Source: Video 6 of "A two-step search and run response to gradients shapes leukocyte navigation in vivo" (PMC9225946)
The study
The authors film neutrophils in living, anaesthetised zebrafish larvae (about 3 days old) before and after new attractant gradients, and use drugs to test what the actin cytoskeleton contributes.

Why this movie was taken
Neutrophils express PHAKT-EGFP (shown in grey), a probe for the PI3K product PIP3. The caption lists three parts, apparently shown one after another. A: tail fin after amputation ("TF Wound" label; clock relative to wounding); the actin polymerisation inhibitor Latrunculin-B (LatB) is added, then the attractant LTB4; 15 s per frame, scale bar 15 µm. B: head, 1 µM LatB, then a two-photon laser wound (LW). C: head, laser wound without LatB. B and C: 30 s per frame, scale bar 20 µm. Arrows mark cells to watch. The printed clock, read as min:s, starts at 80:00 and does not run continuously across parts; the last frame reads 09:00, probably part C. Exact part boundaries are unsure.

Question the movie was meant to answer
How are neutrophil shape, movement and PIP3 probe distribution before and after gradient exposure, with and without LatB?

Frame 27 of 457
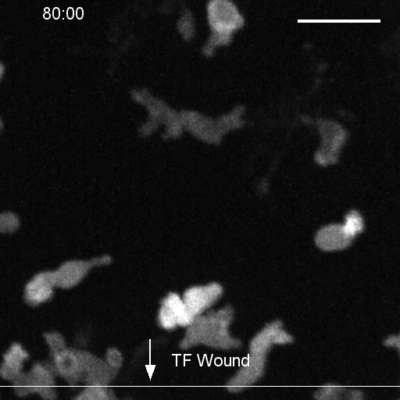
These neutrophils have been drawn into the tail fin by its amputation, and at 80 min after wounding many have gathered close to the cut edge. Normally, attractants from damaged tissue bind G-protein-coupled receptors, and the side of the cell facing higher attractant activates PI3K. PI3K makes PIP3 in the plasma membrane, Rac drives actin polymerisation into a leading pseudopod, and myosin contraction pulls in the rear. PHAKT-EGFP binds PIP3, so it shifts from cytosol to membrane where PI3K is active. Because actin also feeds back on PI3K in cultured neutrophil-like cells, adding LatB and then LTB4 asks whether a cell can still sense direction once it can no longer build a protrusion.

No drug is marked yet, and the cells look as if their actin is working: several are elongated, one carries several branches, and another has a broad, brighter end opposite a thin tail, probably front and uropod. One rounded cell carries a single intense lobe, possibly a PIP3-rich pseudopod, though a thicker region or an overlapping cell would also look bright. Differences between whole cells probably reflect probe expression or depth. The long axes point in varied directions, so a shared heading cannot be read from this frame alone.

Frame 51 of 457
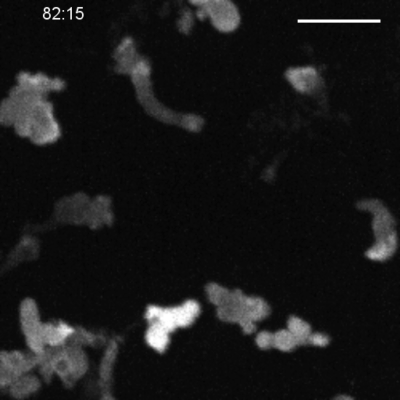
The neutrophils are still rebuilding their actin fronts and crawling several micrometres per minute, so this looks like the baseline before LatB has any visible effect. The tailed cell near the wound supports the front-and-uropod reading: its PHAKT-richer end leads into the cluster while the thin tail follows, and it then turns along the wound. Inside the cluster, a PHAKT ring a few micrometres wide around a dark centre, already faint at 80:00, brightens beside a compact spot at 81:00–82:00. It could be a phagosome or macropinosome, since PHAKT marks neutrophil phagosomes in other zebrafish work (PMC12444860).

The rounded cell's bright lobe persists at one end as the body elongates. By 82:15 the brighter end faces the wound and the opposite end tapers. This favours a PIP3-rich pseudopod that has swung round, perhaps through PI3K and Rac reinforcing each other at a steerable front, though local thickness remains possible.

Headings differ: the two cells farther from the wound shift away from it, one trading its branches for a single stretched axis, while the brightest cell mostly remodels its lobes in place. At this late stage the wound gradient may be weak, or local cues may compete with it.

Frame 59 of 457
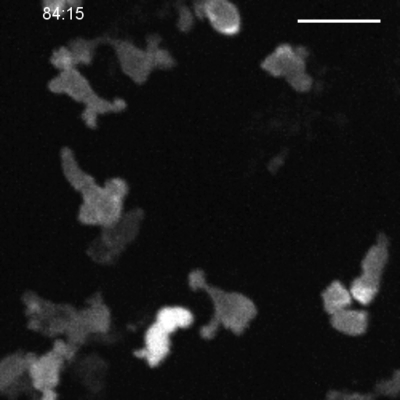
The neutrophils still have working actin fronts, with no sign of LatB, and PIP3 tracks where those fronts are. The tapered cell keeps its PHAKT-rich end in the lead for two minutes, advancing about 4 µm/min while its tail shortens, which strengthens the pseudopod reading. Its neighbour also leads with a PHAKT-rich tip until 83:30. The tip then dims as the cell becomes U-shaped and one arm comes up against the first cell's front, so a front can be dismantled and rebuilt within about 30 s, probably as competing protrusions share PI3K and Rac activity.

A cell far from the cluster gains a thin PHAKT rim on one edge by 84:00, better explained by membrane recruitment than by thickness. Within the cluster, the first PHAKT ring dims and a second one, at a different place, sharpens by 82:45 and is still visible at 83:45, so such structures recur; a macropinocytic or phagocytic compartment remains likely. Two overlapping neutrophils separate, and one crawls roughly wound-ward with a trailing tail, so movement away from the wound is not general.

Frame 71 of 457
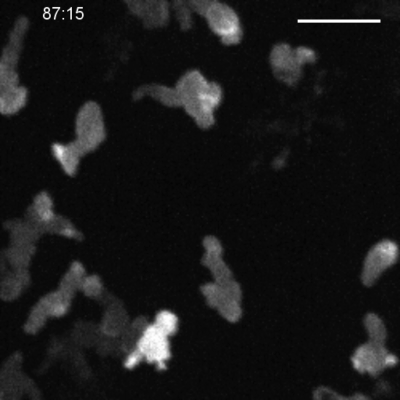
The neutrophils can still build and repolarise fronts, so neither cell polarity nor crawling shows any LatB effect yet. The tailed cell abandons its broad front at 84:45 and sends a PHAKT-richer lobe out to one side. The body follows at about 8 µm/min while the old tail is drawn in, as expected if new actin assembly and rear contraction are coupled.

By 85:45 its front splits into several lobes as it nears the branched neighbour. The two touch at about 86:00–86:30, and by 87:00 they have parted, the neighbour carrying a PHAKT-rich lobe on the side away from the contact that becomes a sharp edge by 87:15. Contact may bias where PI3K and Rac stay active, but this neighbour had begun a lobe there beforehand. Another neutrophil nearly rounds up at 86:15, then regrows a PHAKT-richer lobe, so rounding alone need not mean actin loss.

Between 87:00 and 87:15 nearly every cell changes shape and place far more than in any other 15 s. A recording gap is likely there, probably while the larva was handled, so I would not take speeds from that step.

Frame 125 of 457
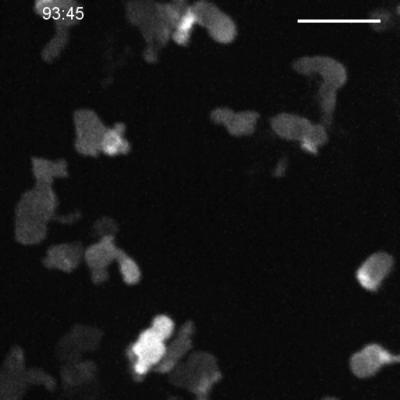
The neutrophils are losing crawling power after LatB, marked at 88:15, while still concentrating PIP3 in places. LatB binds actin monomers, so leading edges run short of new filaments as the drug penetrates. The tailed cell's front shows this best: it advances about 5 µm/min until 90:30, then only about 1 µm/min after 91:30, when the authors mark slowing. Its long rear is not drawn up. A neck between front and rear is already narrow at 90:30 and thins to a thread by 91:45, still visible at 92:45, so these two swollen bodies are one cell pulled out between its ends.

The hook-shaped neighbour loses its PHAKT-rich tip between 90:30 and 91:30 and stays stretched, and the brightest cell loses its slender processes. Other cells keep PIP3 foci: the formerly branched neighbour barely moves yet builds a PHAKT-rich lobe on its opposite side, and a compact, nearly stationary cell also shifts its PHAKT-rich edge. PI3K polarity can therefore outlast efficient crawling, though shape changes show that LatB has probably left some actin assembly intact.

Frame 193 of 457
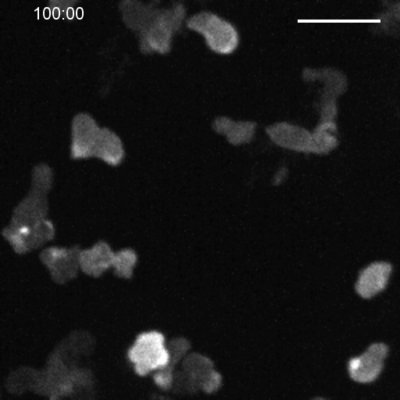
The neutrophils have almost stopped crawling, yet PI3K keeps making local PIP3 patches, and it does so before LTB4. From 94:30 to 95:45 the formerly branched neighbour pushes out a PHAKT-rich process about 8 µm long and the tailed cell's front a shorter one. Both draw back by 96:45 with little movement of the bodies, as if LatB leaves enough filaments to start a protrusion but not to pull a cell along. Compact cells also hold PHAKT-rich ends, and a PHAKT ring is sharp in the cluster at 95:45–96:45.

After LTB4 is marked at 97:15, the wide-ended cell gains a sharp PHAKT line along one side by 98:15, then foci and curved rims at its opposite end by 99:45. One compact cell's patch moves from an end to its flank, but another's end, strongly PHAKT-rich at 93:45–94:45, is nearly even. In other amputated larvae, added LTB4 enters through the cut and forms a gradient in the fin (PMC10393954), so wound-facing patches would be expected if cells could read it. The patches face different ways and are no stronger overall than before, so neither a shared compass nor LTB4 dependence is shown.

One cell swells a rounded lobe by 99:45, perhaps a pressure-driven bleb. The thread joining the tailed cell's two bodies persists.

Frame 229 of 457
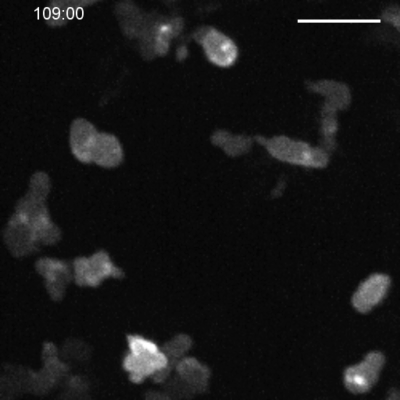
The neutrophils stay anchored while PI3K activity keeps changing position inside them, so LatB has separated PIP3 patterning from crawling. In the compact cell far from the cluster, the PHAKT patch leaves one end, appears toward the opposite end by 104:30–106:00, and is back near its start at 109:00. The wide-ended cell loses its basal foci by 104:30, then gains a patch on its other flank by 107:30. The tapered cell beside the upper group brightens at its narrow end at 101:30, then at its rounded end from 107:30.

Not every patch wanders: the formerly branched neighbour again pushes out a PHAKT-rich lobe at 101:30–102:15, from the same end it used before LTB4, and it brightens there once more near 106:00 before fading. Patches that come and go without a shared heading fit an excitable PI3K–Ras network without a stable actin front. In latrunculin-treated Dictyostelium, PIP3 waves run without actin, and actin is thought to stabilise them (PMC6432713). LTB4 may excite the network, but no common direction toward the wound emerges. Whether patches travel or re-form is unclear.

Small lobes shrink without moving the body. The suspected bleb is largely withdrawn by 101:30, and the thread to the tailed cell's rear body remains.

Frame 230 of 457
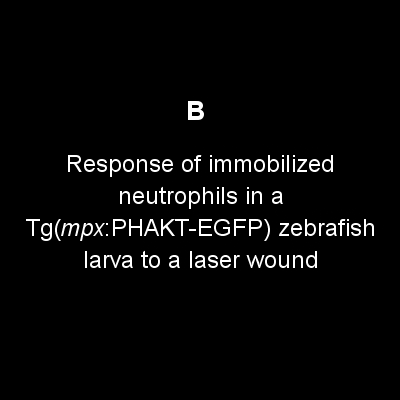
No cells are visible here: a title card closes part A and opens part B, so nothing after this point continues the tail-fin cells. Part A ended with its LatB-treated neutrophils anchored and their PHAKT patches still facing different ways.

Part B moves to neutrophils in the head, which the authors call immobilized, presumably by the 1 µM LatB. The mpx promoter limits PHAKT-EGFP largely to neutrophils. A laser wound makes a cleaner test than LTB4 added to an already wounded fin. Added LTB4 can form a gradient through the open cut (PMC10393954), but its timing and slope are not shown here, whereas laser damage has a known place and time.

If receptors can steer PI3K without a moving actin front, PHAKT should collect on the wound-facing sides of several cells soon after the wound. Scattered or wandering patches would instead suggest excitability without a compass, or a gradient too weak to read.

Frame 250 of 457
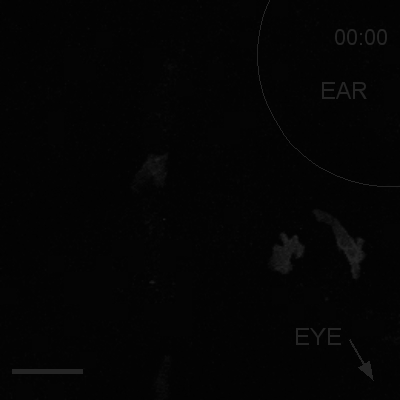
Part B opens on neutrophils in the head, between the ear and the eye, at 00:00. This is a baseline: no wound is marked yet, and a single view cannot show whether LatB has already stopped these cells. Their shapes would fit either state. One cell is compact, about 10 µm across, with several blunt lobes. Its neighbour stretches over about 20 µm, from a thin end near the ear to a wider, lobed end pointing roughly eyeward. A fainter cell is branched. The anchored tail-fin cells also kept irregular outlines, so LatB need not round a neutrophil; remaining cortical actin and adhesion probably hold the shape.

PHAKT is stronger in the wide end of the elongated cell, possibly a PIP3-rich former front, though thickness could contribute. The whole picture, labels included, is dim, probably a fade-in, so low probe signal here does not mean low PI3K activity. Such pre-existing asymmetry matters: a wound response should shift PHAKT away from this starting pattern, ideally toward the wound in several cells.

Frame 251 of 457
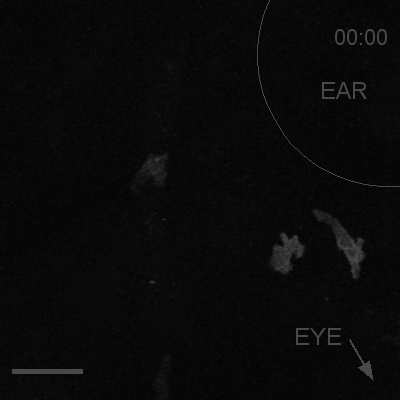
The neutrophils have not changed: the clock still reads 00:00, and cells and labels brighten together, which confirms the fade-in. The brightening therefore says nothing about PI3K activity, and whether LatB has stopped these cells still cannot be judged.

The baseline is now easier to read. In the elongated cell's wider part, PHAKT outlines dimmer rounded areas instead of filling the region evenly, as thickness alone would tend to make it do. The dim areas may be nuclear lobes or vacuoles that hold less probe, and the brighter lines between them may be cytoplasm or folded, PIP3-rich membrane, so this end is not clearly a former front. The compact cell carries PHAKT more evenly through its lobes, with at most a slightly stronger eyeward edge. Neither cell shows one dominant PHAKT-rich edge, so a sharp wound-facing patch should stand out if the receptors can steer PI3K.

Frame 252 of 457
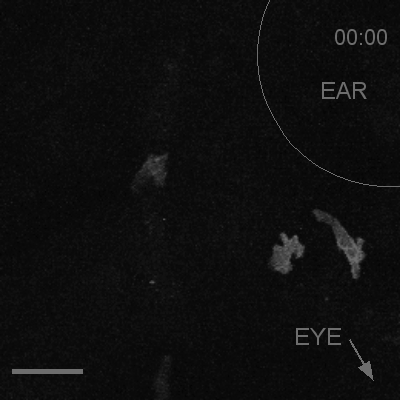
The neutrophils have not changed: the clock still reads 00:00, every outline matches the previous view, and cells and labels are still brightening together. The added signal is the fade-in, not new PIP3, and this is probably the same recorded moment, so it cannot test whether LatB has stopped the cells.

The clearer view mainly firms up the baseline. The elongated cell again shows PHAKT-richer lines around dimmer rounded areas in its wider part, and its thin end near the ear stays weaker. The compact cell keeps its blunt lobes with nearly even PHAKT, apart from a faint, slightly brighter band near its eyeward edge. That band could be a little PIP3-rich membrane or just a fold, and because it is there before any marked wound, a later eyeward signal in this cell would count as a response only if it clearly strengthened or spread.

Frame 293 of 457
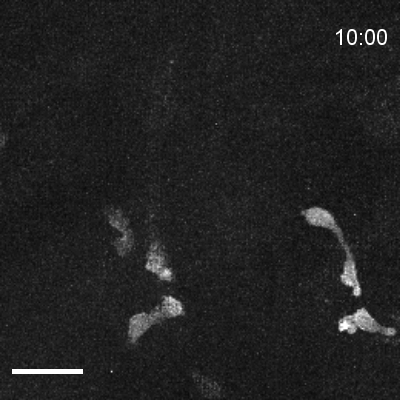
The head neutrophils are losing their actin-driven crawling, so "immobilized" describes where part B is heading: at 00:00 LatB had not yet stopped them. The original elongated cell crawls out of view by 03:30, and the branched cell stretches and moves eyeward behind a wide front. The compact cell spreads into several arms by 03:30, and by 06:00 it is forked, with a PHAKT-rich tip pointing eyeward.

From 07:00 that tip advances roughly 5 µm/min until 09:00, when the authors mark slowing, then only about 2 µm over the next minute. The rear stays put, and from 09:00 a thin neck joins two swollen ends. Starved of new filaments, the front probably stalls while adhesions hold the unretracted rear. The visible neck resembles the thread between two bodies in part A.

A newly arrived neighbour's sharp PHAKT edge becomes a cluster of small, bright rounded lobes, perhaps blebs where the cortex has weakened. No wound is marked yet, so these PIP3-rich sites are pre-wound asymmetries.

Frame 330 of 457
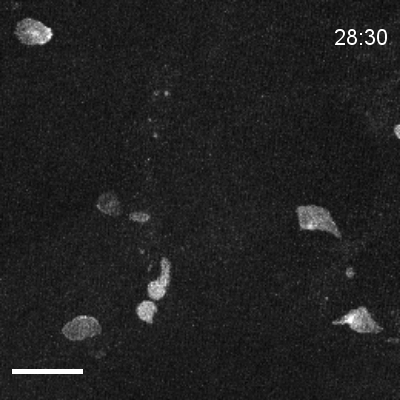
LatB now seems to have halted most head neutrophils, but unevenly: one newcomer still advanced about 4 µm/min from 16:00 to 19:00, so crawling failed later than the slowing at 09:00 suggested. From 22:30 the bodies mostly hold position, and several round up or simplify as branches are lost.

Three cells thin at the middle. The long-necked cell's neck narrows to a thread at 10:30, refills by 11:30, then thins again by 13:30 as most of its contents draw into one end, leaving a small round body in place to 28:30. Such a thread can therefore still carry cytoplasm. The newcomer becomes two round bodies by 25:30, and a fainter cell's PHAKT-rich lobe sits apart by 28:30. Tension between adhered ends probably draws out a neck that weakened cortical actin cannot support, a possible form of pearling. Unseen tethers may remain, and the newcomer could be two cells.

The suspected blebs are gone by 13:00, and that cell later brightens near a thin process. The cell farthest out is strongly PHAKT-rich at one end at 18:30–20:30, more weakly afterwards. No wound is marked in these views, so such asymmetries remain baseline.

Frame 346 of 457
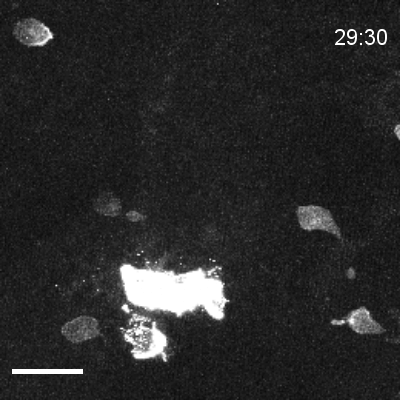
The laser has killed a patch of head tissue about 30 µm wide, giving the stalled neutrophils a local attractant source for the first time. At 29:00 a round cavity, probably a cavitation bubble, sits above the debris, and by 29:30 it has collapsed. The saturated signal is burnt tissue, not PHAKT. The paired round bodies that lay there are destroyed or hidden.

Neighbouring cells hold their places, and one fits early PI3K steering. The far rounded cell, about 80 µm away, gathers its existing PHAKT-rich end into a thin, sharp membrane line already by 29:00, still there at 29:30. The probe on its wound-facing quarter is about 2.5 times that on the far quarter, up from 1.8 at 28:30. A small attractant could diffuse this far within tens of seconds. However, the line faces roughly 40° off the wound, and this cell reached a similar bias at 18:30–20:30 with no wound, so spontaneous excitation is just as possible. The cell with the thin process, which beads, shows a wound-side bias at 29:00 barely above its earlier range, and it drops again by 29:30. The two remaining well-resolved cells show no clear wound-facing patch. A shared compass is not established.

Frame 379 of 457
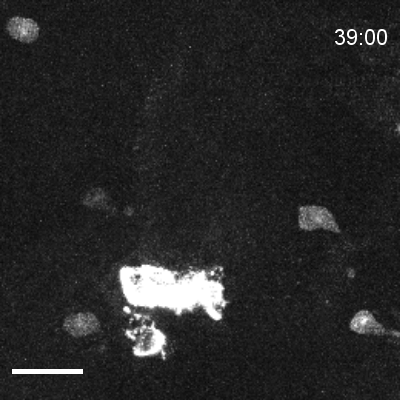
The neutrophils near the wound stay stalled and do not build sharp PIP3 rims on their wound-facing sides, which weakens my earlier suggestion of PI3K steering. The far cell's sharp PHAKT rim lasts no more than about a minute and has mostly faded by 30:00. Its probe then looks spread through the cytoplasm as the body rounds, shifting only about 3 µm, slightly away from the wound. At 32:00 the authors mark four cells. Three, including the oval cell within about 10 µm of the debris, carry nearly even probe.

The fourth, the cell with the thin process, is the exception to check. From 31:00 to 39:00 its wound-near end stays about twice as bright as the other, but there its wound-ward process thins away and the cell becomes a rounded body with a tail pointing away. The bright spot lies inside that wider end without a rim, so thickness could explain it as well as PIP3.

The far cell's rim may have been a brief receptor response that adapted, or spontaneous excitability. Without new actin filaments, feedback may be too weak to stabilise PI3K activity, though a fading gradient is possible. The wound without LatB should help separate these.

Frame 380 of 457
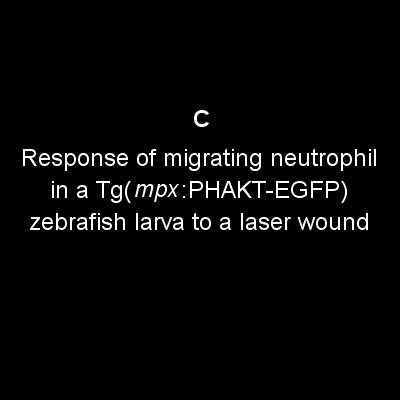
No neutrophils are visible here: a title card closes part B and opens part C. At 39:00, ten minutes after their wound, the LatB-treated cells were still stalled and rounded or simply tapered. PHAKT was spread through most bodies, even in the oval cell beside the debris, and none had a sharp wound-facing rim. Only the tapered cell stayed brighter at its thicker, wound-near end.

Part C supplies the missing comparison: the authors call its neutrophil "migrating", so its actin should be intact when the laser wound is made. If moving actin fronts help a cell read or stabilise a gradient, this neutrophil should turn toward the wound and hold a PHAKT-rich edge there. It could do so by steering its existing front or by building a new one, and whether PHAKT shifts before or after the protrusion would hint at which leads. If its PIP3 stays unaligned too, a weak wound signal becomes a likelier explanation for part B. One cell, probably in another larva, can illustrate the contrast but not settle it.

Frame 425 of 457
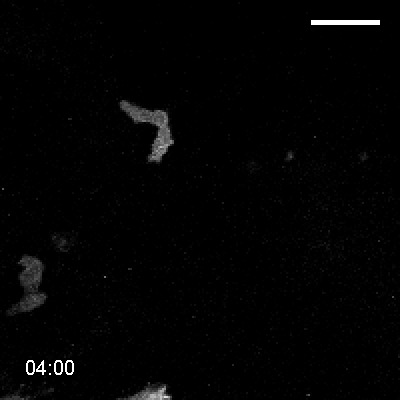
The marked neutrophil is crawling with a working actin cytoskeleton and a PHAKT-rich front, the state LatB removed in part B. Until 03:30 it advances about 6 µm/min on a fairly steady course, its rear following, so the cell pulls its back along, probably by myosin contraction, instead of stalling on unretracted adhesions. The leading quarter carries about 1.3–1.9 times the PHAKT of the rear, though thickness may contribute.

The front repeatedly swings and the rear then falls into line: it bends at 01:30–02:00, the body straightens by 03:00, and by 04:00 the cell is longer and sharply bent again, with the PHAKT-richer arm at roughly a right angle to the dimmer rear. This suggests that PI3K activity moves with a steerable front. The last step, to 04:00, is about 10 µm, well above the others, and a neighbour also changes abruptly, so recording may have paused there and I would not take a speed from it.

No wound is marked yet, so this polarity and turning are baseline. The cell could be following local cues or the spaces between tissues.

Other cells also enter the field. One is elongated with a thin tail until 03:30, then has two lobes joined by a neck by 04:00. If it is one cell, it cautions that necks alone do not indicate LatB damage.

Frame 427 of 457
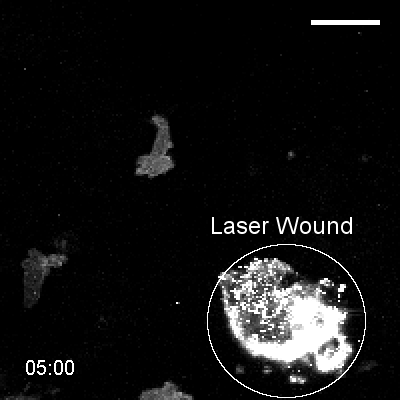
The laser has killed tissue about 40 µm across, and these neutrophils meet the new attractant source with their actin working. Damage is first visible at 04:30 and saturates by 05:00, again burnt tissue rather than PHAKT. By chance or design it lies only about 20° off the course the marked neutrophil was already following overall, so simply approaching it would be weak evidence of guidance.

Instead of continuing, the marked neutrophil remodels its front, which widens into several lobes by 04:30 and is about 11 µm broad by 05:00, while the rear draws in about 10 µm, straightening the bend. PHAKT stays modestly higher in the front, without a sharp rim. Its lobes spread both toward and away from the wound, the away side growing more in the last 30 s, and the body's shift points as much as 45° off the wound. It has not yet chosen a direction. It may be sampling a gradient that is still building, or just exploring as before.

The two-lobed neighbour now behaves as one cell: its neck disappears, its lower tip retracts, and it sends a PHAKT-richer arm roughly wound-ward. The arm began widening by 04:30, so a wound response is possible but unproven. The cell at the field's edge also shifts wound-ward by about 6 µm, though its earlier heading is unclear.

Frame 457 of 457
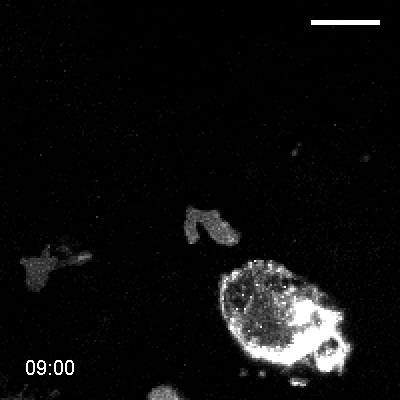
The marked neutrophil, with its actin intact, pauses, chooses a lobe, and then runs to the wound, which no LatB-treated cell in part B did. From 05:00 to 07:00 its body moves only about 1 µm/min and shortens. PHAKT is bright in the away lobe at 05:30. By 06:30 the away lobe has shrunk and the wound-facing lobe, where the authors' arrow points, is PHAKT-richer. From 07:30 to 09:00 the body then moves about 16 µm/min, nearly three times its pace before the wound, steering to within about 20° of it. The shift of PIP3 bias therefore precedes the run, but a lobe is already there, so which leads is unresolved. The cell as a whole also brightens as it compacts, so thickness adds to the signal, and its front bias is no larger than before the wound.

At 08:30 the front forks, and by 09:00 the wound-ward arm ends about 6 µm from the debris, only modestly PHAKT-rich at the tip. The dimmer second arm is the other prong of that fork, a losing protrusion left in place as the rear is drawn in.

The neighbour withdraws its wound-ward arm by 07:30, then extends a thin process with a bright tip, while its body lags. The cell at the field's edge rounds up without advancing further.

This contrast fits moving actin fronts helping neutrophils choose and follow a direction, but one clear responder, already heading roughly that way, cannot prove it.

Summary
Neutrophils crawl by coupling receptor-driven PI3K to actin: PIP3, reported by PHAKT, and Rac build a front, and contraction probably pulls in the rear. In the amputated fin (80:00–88:15), cells advanced about 4–8 µm/min behind PHAKT-richer fronts, and repeatedly dismantled and rebuilt those fronts. After LatB at 88:15, crawling slowed from about 90:30 and almost stopped by 97:00, as expected when fronts run short of new filaments. PHAKT patches and short-lived processes kept forming before LTB4. After LTB4 at 97:15, patches went on appearing and moving until 109:00, no stronger overall and facing different ways, while bodies stayed anchored.

In the LatB-treated head, cells slowed unevenly from about 09:00 and mostly stalled by 22:30, with necks forming and bodies rounding. After the laser wound near 29:00, one far cell showed a sharp, roughly wound-facing PHAKT rim for about a minute, and none held such a rim to 39:00. Without LatB, a crawling cell met a wound at 04:30, almost stopped while its front spread into lobes, shifted PHAKT to the wound-facing lobe by 06:30, then ran at about 16 µm/min to within 6 µm of the debris by 09:00.

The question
The movie answers this partly. With actin working, neutrophils are elongated and motile, with PHAKT-richer fronts before a new gradient (frames 27–71, 425). After wounding, one paused, broadened its front, then ran to the damage (frames 427, 457). Its PHAKT moved between lobes, but its front bias was no larger than before. With LatB, cells stall, and many simplify or round, before exposure (frames 193, 330). LTB4, which can form a gradient in an amputated fin (PMC10393954), was followed by unaligned patches like those before it (frames 193, 229). The wound was followed by one brief rim, matched by an equally strong bias in the same cell before wounding; another cell stayed brighter at its thicker, wound-near end (frames 346, 379). LatB's effect on movement is clear. That actin helps stabilise aligned PIP3 is supported but unproven: there was one clear responder, already heading within about 20° of the wound, the wounds differed, and no volume marker excludes thickness.

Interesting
1. PHAKT patches shift between ends of some anchored cells, while another cell reuses one end (frames 125–229). This may be PI3K–Ras excitability without an actin front, as in latrunculin-treated Dictyostelium (PMC6432713). I am fairly sure of the shifts, and that patches do not need LTB4 to start. Faster imaging with a volume marker, LatB without LTB4, and PI3K inhibition would test this.

2. Stalled LatB cells form necks between swollen bodies (frames 293, 330; also 90:30–109:00). Adhered ends may pull on a weakened cortex, so tension pearls the cell. One neck thinned to a thread and refilled within a minute, so apparent separation need not be real. I am fairly sure of the necks, less so of any final separation. A membrane marker in sparsely labelled cells, with myosin or adhesion inhibition, would test this.

3. The marked cell nearly stopped for two minutes with lobes toward and away from the wound, then ran faster than before it (frames 427–457). This may be sampling by competing protrusions before commitment. I am sure of the pause and run in this cell, but not that they are general. Imaging actin and PIP3 together in many cells, with light-controlled Rac biasing one lobe, could show which leads.

